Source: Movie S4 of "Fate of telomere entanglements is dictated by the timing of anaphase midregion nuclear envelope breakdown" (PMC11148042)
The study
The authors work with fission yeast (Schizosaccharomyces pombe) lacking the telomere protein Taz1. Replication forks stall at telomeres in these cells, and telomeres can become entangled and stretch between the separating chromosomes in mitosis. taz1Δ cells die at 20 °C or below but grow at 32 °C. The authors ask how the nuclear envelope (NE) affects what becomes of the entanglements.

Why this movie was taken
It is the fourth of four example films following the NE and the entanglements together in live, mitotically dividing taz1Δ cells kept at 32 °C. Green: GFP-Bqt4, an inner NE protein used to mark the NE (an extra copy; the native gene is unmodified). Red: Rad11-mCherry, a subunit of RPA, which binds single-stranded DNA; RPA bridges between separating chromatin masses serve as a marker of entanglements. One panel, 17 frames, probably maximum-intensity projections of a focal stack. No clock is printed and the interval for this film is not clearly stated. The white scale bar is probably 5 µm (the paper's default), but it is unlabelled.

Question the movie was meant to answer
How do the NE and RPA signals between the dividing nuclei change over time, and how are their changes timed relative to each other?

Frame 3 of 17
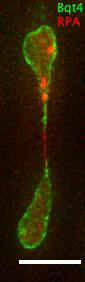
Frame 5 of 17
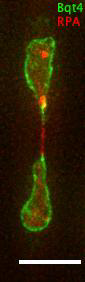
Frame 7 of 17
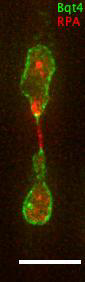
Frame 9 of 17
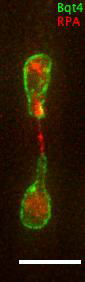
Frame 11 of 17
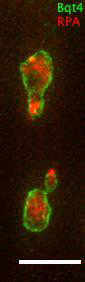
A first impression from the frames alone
Diffuse RPA falls and recovers at different times in the two daughters while RPA-DNA still spans the gap. Seen: diffuse RPA falls in both nuclei as midzone Bqt4 is lost. It brightens from about frame 5 in the RPA-poor daughter and about frame 8 in the RPA-rich one, ending above frame 1 levels. The thread is still present when recovery starts, and the RPA-rich daughter's bridge-facing rim looks open or faint in frames 9-15. Inference: each nucleus may leak and then regain its barrier independently, with the DNA or its RPA cluster perhaps plugging the hole. Alternatively, import may outpace leakage. Nuclear shrinkage explains part of the rise, and bleaching alone cannot explain the recovery. Barrier recovery around trapped DNA, earlier on the side with less damage, would be a notable consequence of an entanglement.

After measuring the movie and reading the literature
Two daughter nuclei lose and regain RPA separately
In one filmed yeast cell whose dividing nuclei are joined by a trapped DNA thread, a DNA-binding protein fades from both nuclei as the membrane bridge breaks and returns at different times, starting before the thread is gone; one of three other films shows a similar return in one nucleus, and the cause, possibly leakage, is untested.

No test of cause is possible here: there is no NLS reporter, 3D total, photobleaching, repair mutant or taz1+ film of this kind. What follows separates a confirmed signal change from an untested mechanism.

Fission yeast divides its nucleus inside a mostly intact envelope and breaks the membrane bridge at the end. In taz1Δ cells an RPA-coated telomere tangle can still cross the gap. In Movie S4 diffuse RPA falls in both nuclei as Bqt4 leaves the midzone, then returns. Without foci, the RPA-poor nucleus reaches 74% of its start at frame 3 and is back by frame 6; the RPA-rich one reaches 66% at frame 5 and is back at frame 14. All masks keep this order. The thread spans the gap through frame 9, so recovery starts before its loss on both sides but finishes first only on the lower side. Overshoot is secure only in the lower nucleus, and the open rim is not secure.

Across films, fall and recovery with the thread present occurs in 2 of 4 cells and 3 of 8 nuclei. In S3 it is one daughter, and its darkest pixels do not recover, which suggests RPA gathering on chromatin. S1 and S2 do not recover. In 3 of 3 asymmetric movies the side with the main RPA focus loses more, but this was noticed afterwards, and two Fig. 1b montages do not follow the rule.

Leakage and re-import, separate in each daughter, is my leading account for S4, at about 50%. Its best support is independent timing in two nuclei sharing one cell, with recovery even of the darkest pixels. Cytoplasmic red gives little help: one S4 measure rises and falls as expected, another does not, and S1-S3 show no such pattern. The paper's large NLS reporter stays in daughter nuclei at 19 °C. The chief rival, at about 35%, is the normal rise of RPA on chromatin after mitosis, visible in wild type. Resealing around DNA and a DNA plug are inferences.

The source paper already reports leakage at midregion breakdown and shows pale daughters in Figs 1b and 3a; searches found no comment on per-daughter loss or recovery. Figs 1, 2, 3 and S2 were viewed; Fig. S1, which has RPA frames, and Figs 4-5 were not, and the reviews were effectively unread. What remains new is the separate timing in each daughter with the thread in place. Key bridge-breakdown papers were not opened, so I class it as a new case of a known kind.

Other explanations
1. Cell-cycle change in RPA (chromatin loading, import or synthesis after mitosis) as main cause of recovery: about 35%, and probably contributes to the late overshoot in any case. For: wild-type nuclei are pale at 4 min, dark and punctate from 8 min; the S3 recovery is confined to brighter pixels. Against: different minima and timing in two nuclei of one cell; S4's darkest pixels recover too.
2. Diffuse RPA drawn onto ssDNA foci or the thread: about 10%. For: deeper loss on the focus side in 3 of 3 asymmetric movies. Against: S4 area-summed red, foci included, falls to 60%; but foci saturate and projections hide material. The RPA-poor nucleus also falls.
3. Nuclear shape or shrinkage as main cause: under 5%. Area changes 12-16% against rises of about 65-100% from the minima; real thickness is unknown.
4. Bleaching, focus, scaling or compression as main cause in S4: under 5%. Bleaching may explain much of S2 and part of S1 (rim green 217→81 and 188→74).

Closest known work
Nearest opened: PMC11148042 (source). Same cells and movies; already reports leakage of nuclear contents at midregion NE breakdown and RPA bridges persisting in the cytoplasm. What is left as new: loss and return of diffuse RPA inside each daughter at different times, with the thread still present, in 2 of 4 cells.
PMC13169360 (opened): S. pombe Alx1 goes via Cmp7 to the spindle-pole NE hole, not to an NE tail; no DNA bridge, no per-daughter leakage.
PMC11228871 (opened by keyword only, no match): companion genetic screens.
Abstracts only: PMC13468122 (human ESCRT-III moves from the reforming NE to ultrafine DNA bridges); PMC12889549 (S. japonicus ESCRT-independent NE assembly); PMC4735346 and PMC7712896 (transient loss of the nucleocytoplasmic barrier in fission yeast meiosis); PMC2953530 (nuclear fission without spindles).
From memory, not opened: Dey 2020 and Expósito-Serrano 2020 on local NE disassembly in S. pombe; they may show leak-and-recover traces in bridge-free cells.

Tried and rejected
Bleaching, display drift and focus as sole cause in S4. Mask dependence: order unchanged. Shrinkage as sole cause. S1 neighbour nucleus as bleach control: at display maximum, uninformative. Cytoplasmic reciprocity as strong support: downgraded, since two S4 measures disagree and S1-S3 do not show it. Open rim: ambiguous. General focus-side rule: narrowed to the movies. DNA plug: not testable here.

